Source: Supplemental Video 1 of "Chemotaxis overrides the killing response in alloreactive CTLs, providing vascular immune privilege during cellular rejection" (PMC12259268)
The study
The authors ask how cytotoxic CD8+ T cells of a transplant recipient interact with the blood vessel lining and with the tubular epithelium of a kidney graft. They use patient biopsies, cultured human cells and intravital imaging of mouse kidney grafts.

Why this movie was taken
It is one of three movies (Videos 1-3) of T cell trafficking in a living mouse graft, filmed by 2-photon intravital microscopy. C57BL/6 mice received a kidney from an OVA-transgenic donor, then fluorescently labelled effector OT-I CD8+ T cells, which recognise OVA. In the matching figure OT-I cells are yellow, control P14 cells (specific for a viral peptide) are cyan, and injected fluorescent dextran marking the vascular compartment is red. Only yellow and red are evident in the two frames seen, so this is probably an OT-I view; the file's caption does not say. Single panel. A yellow arrowhead is present in the last frame; its meaning is not stated. No clock or scale bar is visible; frame interval unknown.

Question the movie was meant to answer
How do the labelled T cells move or stay in place over time, inside and outside the vessels of the graft?

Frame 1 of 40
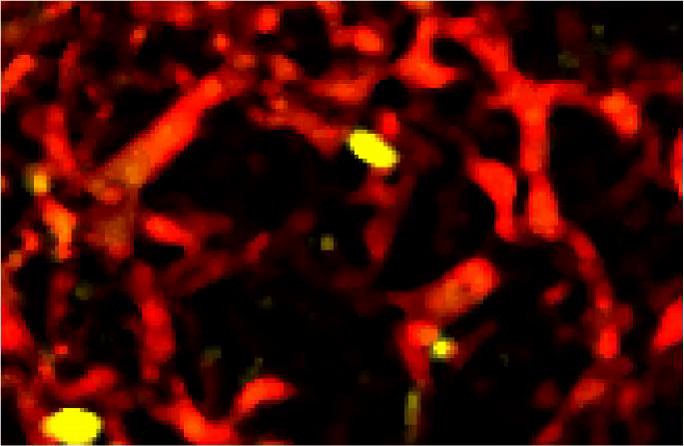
The graft's peritubular capillaries form a branching mesh around the kidney tubules, supplying them with blood and taking up what they reabsorb. Plasma dextran fills this mesh, while the unlabelled spaces between its branches are probably mostly tubules with a thin interstitium. Blood-borne effector CD8+ T cells must slow on the endothelium, adhere and cross it before they can reach the tubular epithelium. In other vascular beds, selectins, chemokines and LFA-1 binding to ICAM-1 drive these steps, and antigen shown by the endothelium itself can strengthen arrest, as for OT-I cells on brain endothelium (PMC10229608). Because the donor carries OVA, OT-I cells could meet their antigen on the vessel wall, on tubular cells, or on both, and the movie asks where they stop and where they travel.

The capillaries are perfused or at least plasma-filled, and dextran remains largely confined to them, arguing against gross leakage here. Two strongly labelled cells, probably OT-I, are present. The central one is elongated and lies between dextran-filled segments, as expected of a cell squeezed into a narrow capillary, though one crawling just outside the wall could look similar. The other, rounder cell lies beside vessels at the edge of the imaged field, where the tissue simply continues out of view. The fainter small signals may be cells partly out of plane, fragments or autofluorescence. One frame cannot separate arrest from migration.

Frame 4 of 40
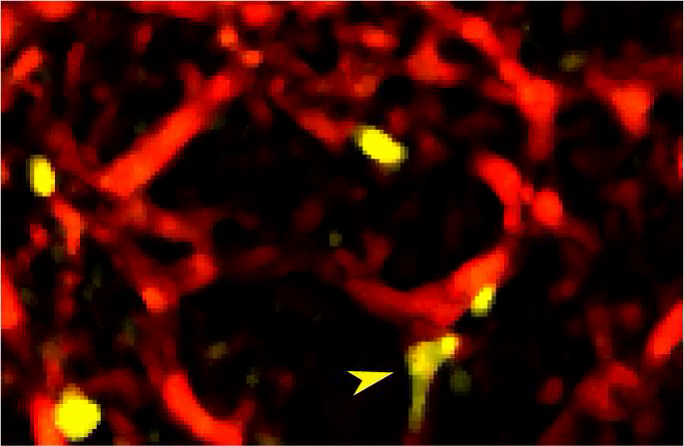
The OT-I cells mostly hold their positions while some change shape, which fits firm adhesion better than being carried along by blood. The central cell stays elongated between the same dextran-filled segments, moving little more than the vessels around it. The cell at the field edge stays beside its vessel but rounds up, so it is held without being inert.

The arrowed signal changes most: a thin strand and a neighbouring bright spot become a broad, branched body tapering to a tail, where dextran filled a capillary segment before. This could be one T cell spreading and displacing plasma inside the lumen, a cell squeezing along or through the wall, or two touching cells.

Vessel segments appear and vanish across the field, so the focal plane is probably drifting. That may also explain the brightening cell on the far side and the new one beside the nearby capillary, supporting the earlier idea that some faint signals were out-of-plane cells. Exit from the vessel is not yet shown.

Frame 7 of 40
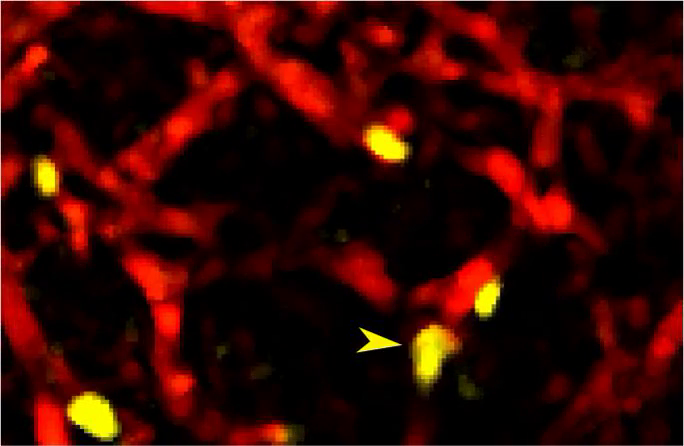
The arrowed OT-I cell draws itself in while staying at the same vessel junction. Its tail shortens steadily and its side arm fades, leaving a compact, tapered body. This resembles the rear retraction of a crawling T cell, where myosin II typically pulls in the uropod, but there is little net travel. The smooth change makes one deforming cell likelier than two touching cells. Faint dextran continues in line with the former tail and overlaps the fading arm, favouring a cell in or against a capillary; crossing is still not shown.

The field-edge cell changes from round to elongated and shifts slightly along its vessel, so it is probably probing or crawling. The other three bright cells hold their places, consistent with adhesion.

Dextran patches and dark gaps change along capillaries that otherwise stay put. Focal drift, which I stressed earlier, may not be the whole cause: passing blood cells that exclude dextran could contribute, implying continued flow around adherent T cells.

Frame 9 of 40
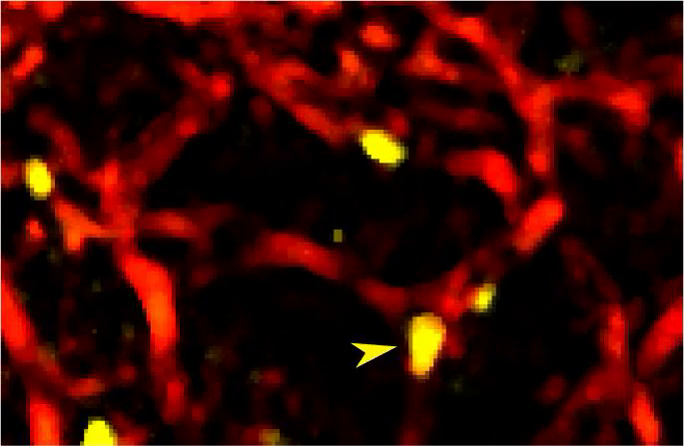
The arrowed OT-I cell finishes rounding up and stays at the vessel junction. Its mottled outline with the fading side arm becomes a smooth, pear-shaped body, shifted toward the junction by less than its own length. Pulling in the rear while the broad end leads would fit slow crawling, probably actomyosin-driven, but so small a step could partly be drift. Faint dextran still continues beyond its narrow end, so the cell is probably in or against that capillary, and exit is not shown.

The field-edge cell makes the clearest move, shifting steadily relative to the others until it is partly outside the view, which supports crawling. The central cell and the one on the far side hold their places and shapes. The small neighbour of the arrowed cell shrinks and dims, probably by leaving the focal plane.

Whole vessel profiles appear or change shape, and a gap in the capillary leading to the junction closes. This favours focal drift over the blood-cell flow I suggested earlier.

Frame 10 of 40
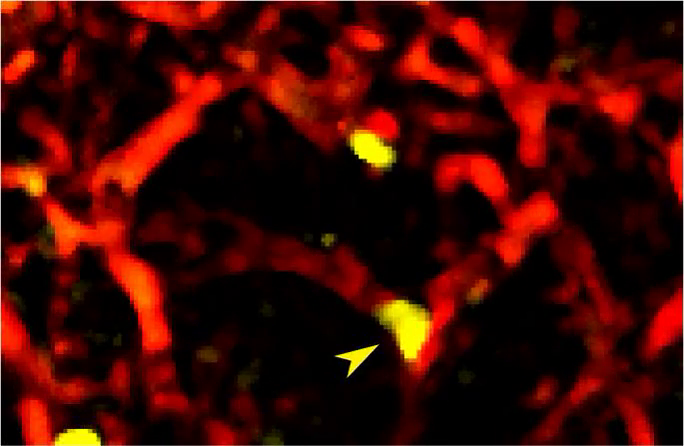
The arrowed OT-I cell spreads again at the capillary junction, so the rounding I called finished was only a pause. Its pear-shaped body becomes a wedge, with the broad end reaching into the mouth of the arching capillary and the narrow end pointing back into the junction. The cell advances by only a fraction of its length, beyond the small shift shared with the vessels. This fits a T cell crawling by protrusion at its front, probably actin-driven, and perhaps testing a branch point. Dextran now borders its flank and continues from both ends, favouring a position in the lumen or against the wall, with no exit shown.

Focal depth also changes: a long capillary segment near the far-side cell brightens while others fade, so a new optical slice may explain part of the wedge shape. The far-side cell's sudden dimming over dextran is therefore probably loss of focus, not detachment. The central cell stays put and elongated, supporting stable adhesion.

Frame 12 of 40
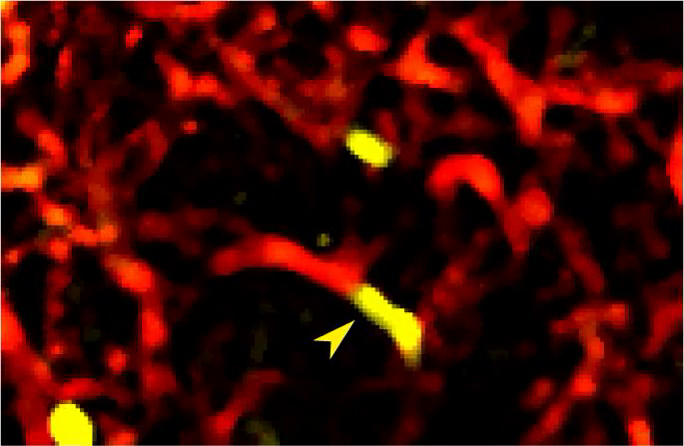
The arrowed OT-I cell commits to the arching capillary, pushing its front into it while its rear stays anchored at the junction. It first broadens as a wedge, then quickly stretches into a rod about as wide as the vessel, with its tip meeting the dextran column end to end. This is the clearest sign so far of a cell inside the lumen, probably elongating by actin-driven protrusion while adhesion holds its rear. A cell flattened outside the wall is less likely but not excluded, and exit is not shown.

The arching capillary brightens sharply as the cell fills its mouth. Plasma held up by a cellular plug could do this, but a long capillary across the tubule space fades and the junction's other branch dims, so a focal shift is likelier.

The field-edge cell returns into view, reversing its earlier course, as a patrolling cell might. The central cell stays put although the dextran profile beside it vanishes, consistent with stable adhesion.

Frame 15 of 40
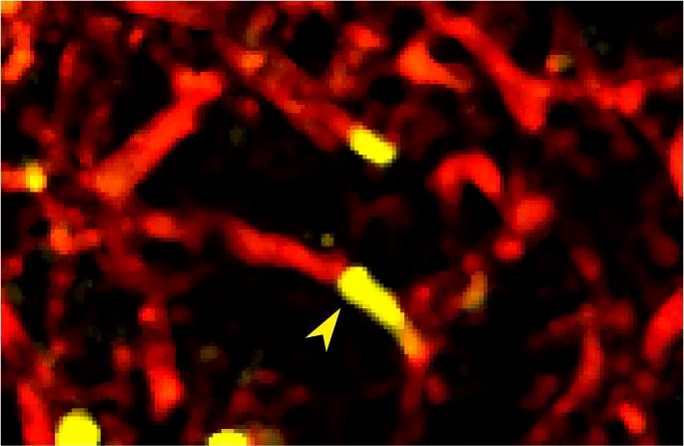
The arrowed OT-I cell shifts its bulk forward into the arching capillary and begins to free its rear. It narrows to a slim rod, then its leading end broadens against the dextran column while the trailing end thins and dims, with dextran now overlapping it at the junction. The front advances only a little, but the cell has gone from thick behind to thick in front. This fits a crawling cell squeezing its contents forward, probably by myosin II contraction, as rear adhesions weaken. Plasma seeping past the tail would explain the overlap, though defocus could contribute. It still appears to be in the lumen.

The central cell stays put, and a dextran column now meets its end in line, favouring adhesion inside a capillary. The long capillary across the tubule space returns, as does bright label near the far-side cell's former position, supporting focus change rather than detachment. Another labelled cell appears at the field edge; arrival and refocusing cannot be separated.

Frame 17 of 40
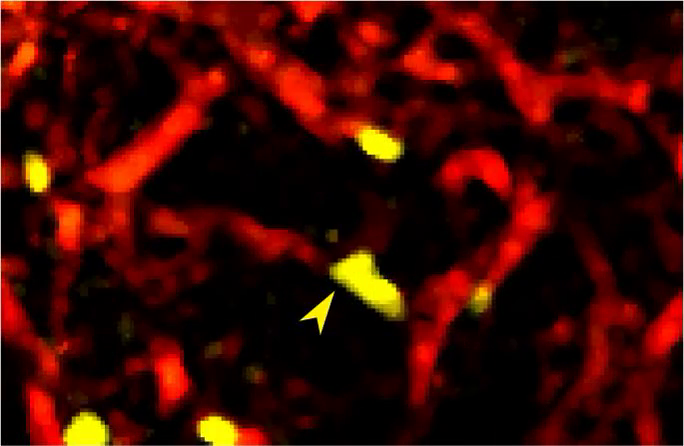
The arrowed OT-I cell lets go of the junction and spreads its front into two lobes, one along the arching capillary and one to its side. The rear shortens first, leaving dextran at the junction without overlying label, and the broadened front then forks. The cell advances modestly while its neighbours drift the other way, so it is crawling. Faint dextran near the side lobe suggests a T cell probing two branches, probably with competing actin-driven protrusions.

Dextran also pulls back from both ends of the cell, weakening the earlier case for a cell plugging the lumen. It could be starting to cross the wall, but the arching capillary dims as the junction's other branch comes into view, so a focal shift could produce the same gaps. Exit remains unproven.

The central cell stays adherent. Of the two cells at the near field edge, the later arrival elongates and moves against the shared drift, probably crawling beside or within its dextran-filled vessel.

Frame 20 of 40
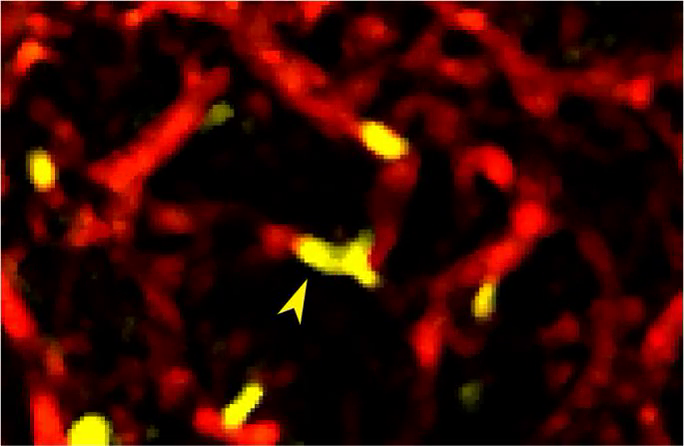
The arrowed OT-I cell settles its competition between two protrusions by moving its bulk into the arching capillary. That lobe first extends as a dim projection, then thickens and brightens, while the side lobe narrows and the rear shortens, giving a Y shape. Front and rear both advance against nearly stationary neighbours, so this is net crawling, probably with actin-driven growth of the winning front and weakening adhesion behind.

Dextran fills in from the central cell down to the arrowed cell's flank, supporting a real branch point there. Dextran also meets the leading tip again, so the gaps I considered a possible sign of crossing were more likely focal; exit is still unproven.

The later arrival at the near field edge rounds up, extends, then becomes a rod occupying space where a dextran strand lay ahead of it, favouring crawling inside a capillary. The central cell stays put with dextran beyond both ends, strengthening the case for intraluminal adhesion.

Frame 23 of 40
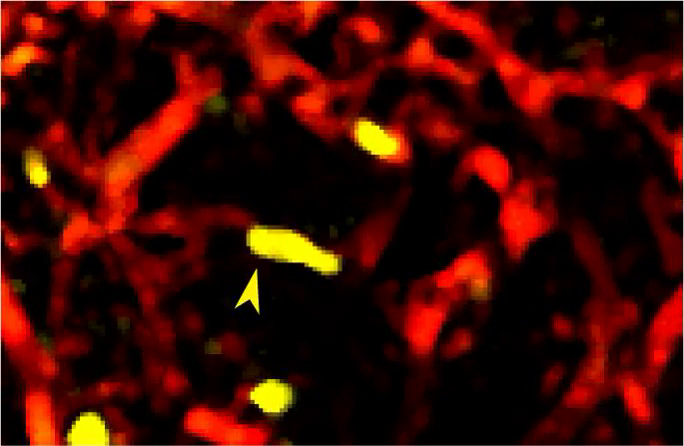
The arrowed OT-I cell resolves the fork and crawls into the arching capillary as a single rod. The side lobe is withdrawn first, then the broad front advances while the narrow tail follows, carrying the whole cell about half its length against only slight shared drift. This fits one dominant actin-driven front with the rear pulled in behind it, probably by myosin II. The front moves into space that dextran had filled and stays in line with the remaining column, strengthening the case for crawling inside the lumen; exit is still not shown.

The later arrival at the near field edge goes from rod to teardrop to sphere, its bulk moving away from the dextran-filled vessel. Little dextran now borders it, weakening my reading of intraluminal crawling: it could be leaving the vessel or sitting in a capillary outside the focal plane.

The central cell remains adherent. The far-side cell dims as nearby vessel profiles change, probably through lost focus.

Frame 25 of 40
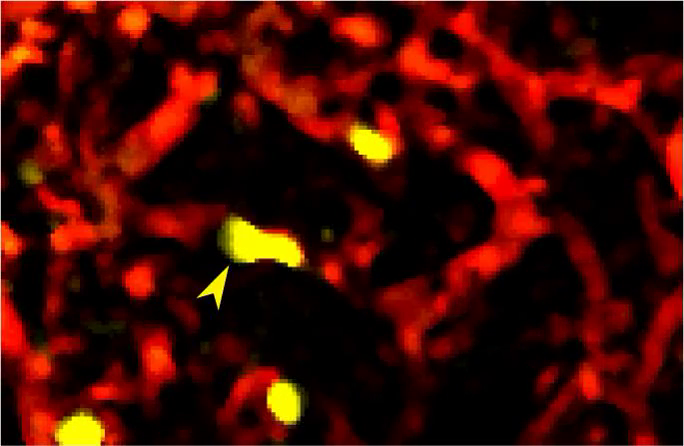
The arrowed OT-I cell keeps crawling along the arching capillary and gathers its bulk at the front. Its rear retracts somewhat faster than its front advances, turning the slim rod into a shorter, curved body with a broad head, and its progress exceeds the drift shared with the central cell. This fits continued rear contraction, probably by myosin II, while the front spreads.

A thin dextran rim appears along one flank, so plasma probably slips past the cell rather than being fully blocked, although a cell pressed outside the wall could look similar. The head now looks wider than the dextran column ahead, with a fainter leading edge. It could be distending the lumen or starting into the wall, but vessel profiles change across the field, so exit remains unproven.

The later arrival elongates slightly and moves against the shared drift. Dextran now curves beside it, weakening my suggestion that it was leaving its vessel. The central cell stays adherent.

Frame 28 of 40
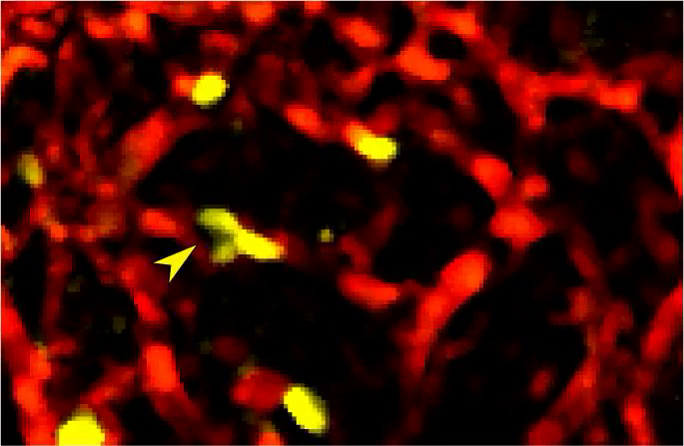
The arrowed OT-I cell forks again as it crawls on, testing two directions before favouring one. Its broad head first sends out a dim lower lobe, which brightens and lengthens. The upper lobe then extends toward the dextran column ahead while the lower one shortens. The rear also moves forward, with dextran close behind it, against a nearly stationary central cell. This again fits competing actin-driven fronts, so the single dominant front I described was temporary.

Both lobes now occupy space with little dextran, leaving a dark gap before the column. The cell could be probing the wall or beginning to cross it, but an unfilled branch or focal shift would look similar, so exit remains unproven.

The later arrival stretches from oval to rod and shifts slightly along or away from its neighbouring vessel, so it is probably crawling too. Another labelled cell brightens at a capillary end where faint label was already present, favouring entry into focus over sudden arrest from flow.

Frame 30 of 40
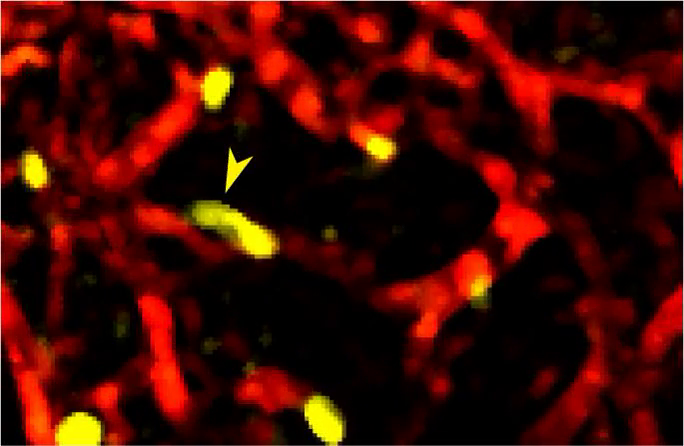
The central cell, adherent since the start, begins to give up its place in the capillary. Its label inside the vessel shrinks from one end to about two-thirds of its recent area while dextran refills that end, and a faint label appears just outside the part that remains. A T cell pushing a first protrusion through the wall could look like this, though a small focal shift could also trim its outline.

The arrowed OT-I cell gives up its lower protrusion and becomes a single body lying beside dextran. The fork merges quickly into a broad wedge, which then slims into a curved rod with a dim front and its bulk still behind. Probably one actin-driven front again outlasts its competitor. Front and rear advance only slightly. A dextran strand now passes under the cell's flank, through the area the lower lobe had occupied. Plasma may have refilled one arm of a branching capillary as the lobe withdrew, or the body may lie partly outside the lumen; nearby vessel profiles also change, so neither is established.

The later arrival edges farther along, consistent with crawling. The small cell that once neighboured the arrowed one at the first junction brightens again where it had faded, favouring refocusing over arrival.

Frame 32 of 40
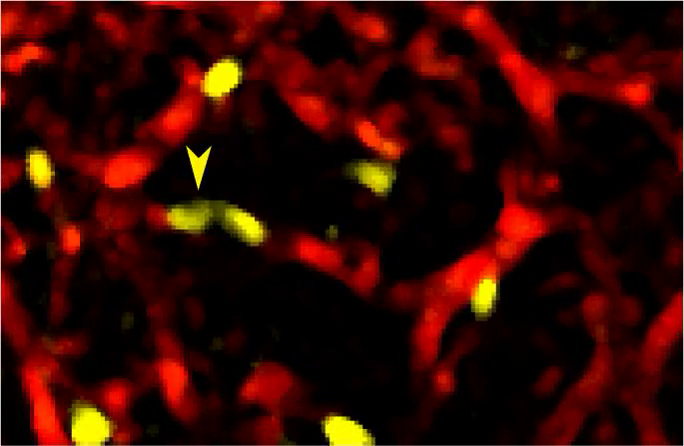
The central cell leaves its stretch of capillary, the clearest candidate for transmigration so far. Its label in the vessel shrinks to a remnant and is then gone, and dextran refills the whole length it had occupied. Over the same steps, a faint spot in the adjoining unlabelled space, probably interstitium beside a tubule, becomes a body about two-thirds of the cell's former area. Lumen emptying while the outside fills fits one cell passing through the wall, and the surrounding capillary pattern changes little meanwhile. In cultured endothelium, effector T cells need myosin IIA to bring the stiff nucleus through (PMC3777879). No obvious dextran cloud accompanies the cell, so any opening is probably kept tight, as known for leukocyte exit (PMC4737874). One cell losing focus as another gains it is less likely but not excluded.

The arrowed OT-I cell stretches forward and narrows at its waist. Its front first extends as a long dim arch while the bright bulk stays behind; the front then fills out, the rear dims, and only a faint bridge joins them. Both ends advance against the shared drift. The front meets the dextran column end to end and the strand under its flank has faded, favouring a cell rounding a capillary bend over one in a wall pore. The later arrival keeps crawling, partly out of view.

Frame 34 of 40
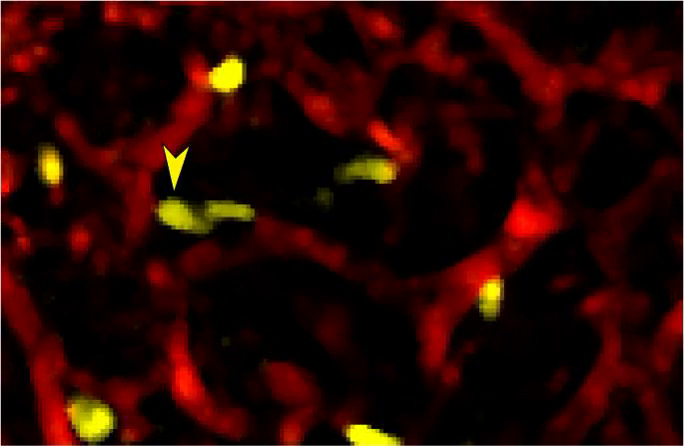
The former central cell lengthens away from the capillary it left, as a T cell moving off after exit would. Its brighter end stays next to the vessel while a dim process extends into the probably interstitial or tubular space, and another faint spot appears beyond it. Dextran still fills its old place, so the vacated lumen has not simply been re-entered. The cell also dims slightly as vessel profiles change, so some of its shape may be set by focus.

The arrowed OT-I cell carries its contents through the narrow waist, which now looks like a real constriction in the cell rather than two separate bodies. The waist first fills in, then the front becomes the bulkier half while the rear thins and dims. Both ends advance modestly against the shared drift, as expected if actomyosin contraction drives cytoplasm, and perhaps the nucleus, forward. Dextran no longer meets the front, which lies in unlabelled space beside one capillary and above another, while the rear tip still nearly touches dextran. Partial exit is possible, but several vessel profiles change together, so a focal shift could have removed the dextran and crossing by this cell is unproven.

The later arrival, partly outside the view, still moves beyond the shared drift; most others hold position.

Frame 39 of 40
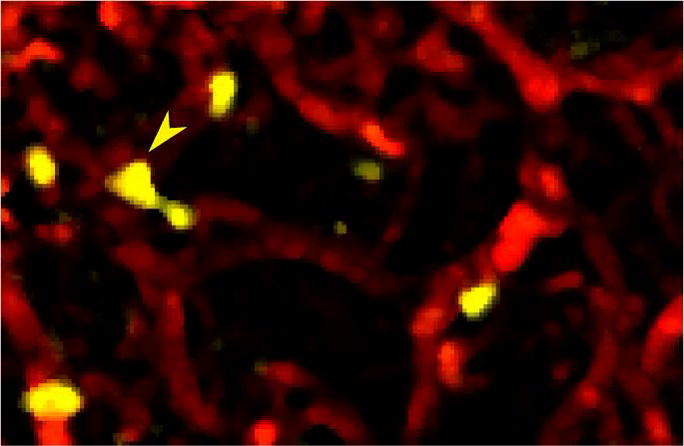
The arrowed OT-I cell crawls to the far end of the arching capillary and pushes most of its bulk into the next vessel junction, trailing a thin neck and a small round rear. After dimming, probably from lost focus, it becomes a smooth rod, then its front swells while the rear narrows. Front and rear both advance well beyond the slight shared drift, so actin growth in front and myosin II contraction behind probably drive it. The front enters space near the junction that dextran had filled, and the rear still lines up with an arm of the arching capillary, weakening the partial exit I revived. A squeeze through the wall could give this hourglass, but the first waist disappeared and the new one lies farther ahead, so one fixed pore cannot explain both.

The former central cell first reaches farther from its capillary, as two dim lobes joined by a thin bridge, then its far lobe fades and the near lobe becomes a small body close to the vessel. It dims at first together with the arrowed cell but does not recover with it, so it has probably moved out of the focal plane or pulled back. Dextran stays in the lumen it vacated, which still supports exit.

The cell at the near field edge vanishes, and label then appears a little way off over a vessel; its return and a new arrival cannot be separated. Other bright cells stay beside their vessels, supporting adhesion.

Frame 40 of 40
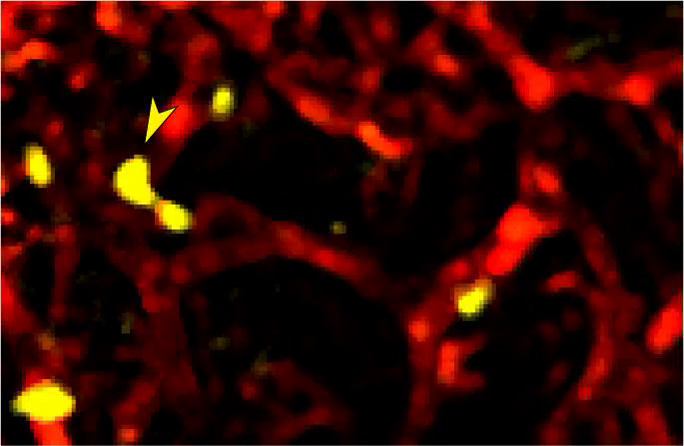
The arrowed OT-I cell stops advancing and gathers into two bodies on either side of a tight waist. Its pointed front retracts and rounds up while the rear lobe swells and the neck between them shortens. The rear moves no more than its neighbours, so net crawling has paused. The waist also shifts only with the tissue, as a cell gripped at a fixed narrow place would show, but one step is too short to prove a constriction. Dextran in an arm of the arching capillary reaches the rear lobe, so at least that part is probably still in the lumen. The front could lie in the next narrow branch or beyond the wall, and crossing by this cell remains open.

The last dim body of the former central cell disappears from the probably interstitial or tubular space, most likely by leaving the focal plane. Dextran still fills the whole stretch of capillary that cell once occupied, so it has not visibly returned there. The cell on the long capillary shrinks and dims, probably from focus; other bright cells keep their places, consistent with adhesion. The movie therefore shows sustained crawling by one cell, persistence by several, and one probable exit whose further course is lost.

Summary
In this graft, peritubular capillaries carry effector T cells past the tubules, and a cell must adhere, crawl and cross the wall to reach the epithelium. Dextran stayed largely vascular throughout.

The arrowed cell, probably OT-I, paused at a capillary junction (frames 4-10), then entered the arching capillary (12-15). It crawled there by repeated cycles: forking, choosing one front, and pulling in its rear (17-30). It narrowed and passed its bulk forward (32-34), reached the next junction (39), and stopped as two bodies around a waist (40). Actin-driven protrusion and myosin II contraction probably powered this. Dextran filled the arch before the cell came (10) and again behind it (40), which favours a route inside the lumen.

The central cell did something different. It held one capillary place until about frame 28, then shrank there as dextran refilled the lumen and label appeared just outside (29-32). It stretched away from the vessel (33-37), then faded (38-40). This is the movie's best evidence for transmigration. Several other cells kept their places, and one near the edge of the field crawled (17-36). Real time is unknown.

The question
The movie answers this in large part. It clearly shows sustained crawling by one cell across a whole capillary segment, from junction to junction (compare frames 10, 20, 30 and 40). Much of that path matches a dextran-filled vessel, so its migration is probably intraluminal. It also shows persistence, by the central cell for more than two-thirds of the movie and by cells beside other capillaries.

One probable exit is visible: the central cell's label moves from lumen to adjoining space over frames 29-32 while nearby vessels change little. A swap of two cells in focus is less likely but not excluded without an endothelial marker or full depth data. Exit by the arrowed cell is not established; branch mouths or focal shifts could explain its shapes.

Without timing the movie gives no speeds. No P14 cells are in view, so it cannot show that antigen causes the behaviour. In the companion Videos 2 and 3, cells in the P14 label also crawl, and in Video 3 two arrowed OT-I cells stay almost still while a P14 cell travels past. Crawling alone therefore does not report antigen recognition.

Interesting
1. The central cell waits through most of the movie, then clears the lumen within a few frames. Adhesion may be long and crossing brief, perhaps once the nucleus passes; effector T cells need myosin IIA for that step (PMC3777879). I am fairly confident of the switch from lumen to outside, not of the trigger. Label endothelium and nuclei in full z-stacks, then inhibit myosin II.

2. After drift is removed, the arrowed cell covers about one length of its elongated body in each of frames 10-20, 20-30 and 30-40, despite forks and pauses. This could mean persistent, adhesion-guided patrolling, perhaps relative to flow. I am confident of the progress, not of the cause. On brain endothelium, cognate antigen slowed OT-I crawling (PMC10229608), so compare OT-I and P14 cells with timed frames and flow direction, then block LFA-1 or ICAM-1.

3. The cell forks (17-20, 26-28) and then withdraws the losing lobe, as if sampling capillary branches or the wall. Dextran-filled branches lie near both forks (19-21 and 29-30), which favours branches. I am confident of the forking, unsure what it senses. Image an actin reporter with labelled endothelium, and compare grafts lacking endothelial OVA.

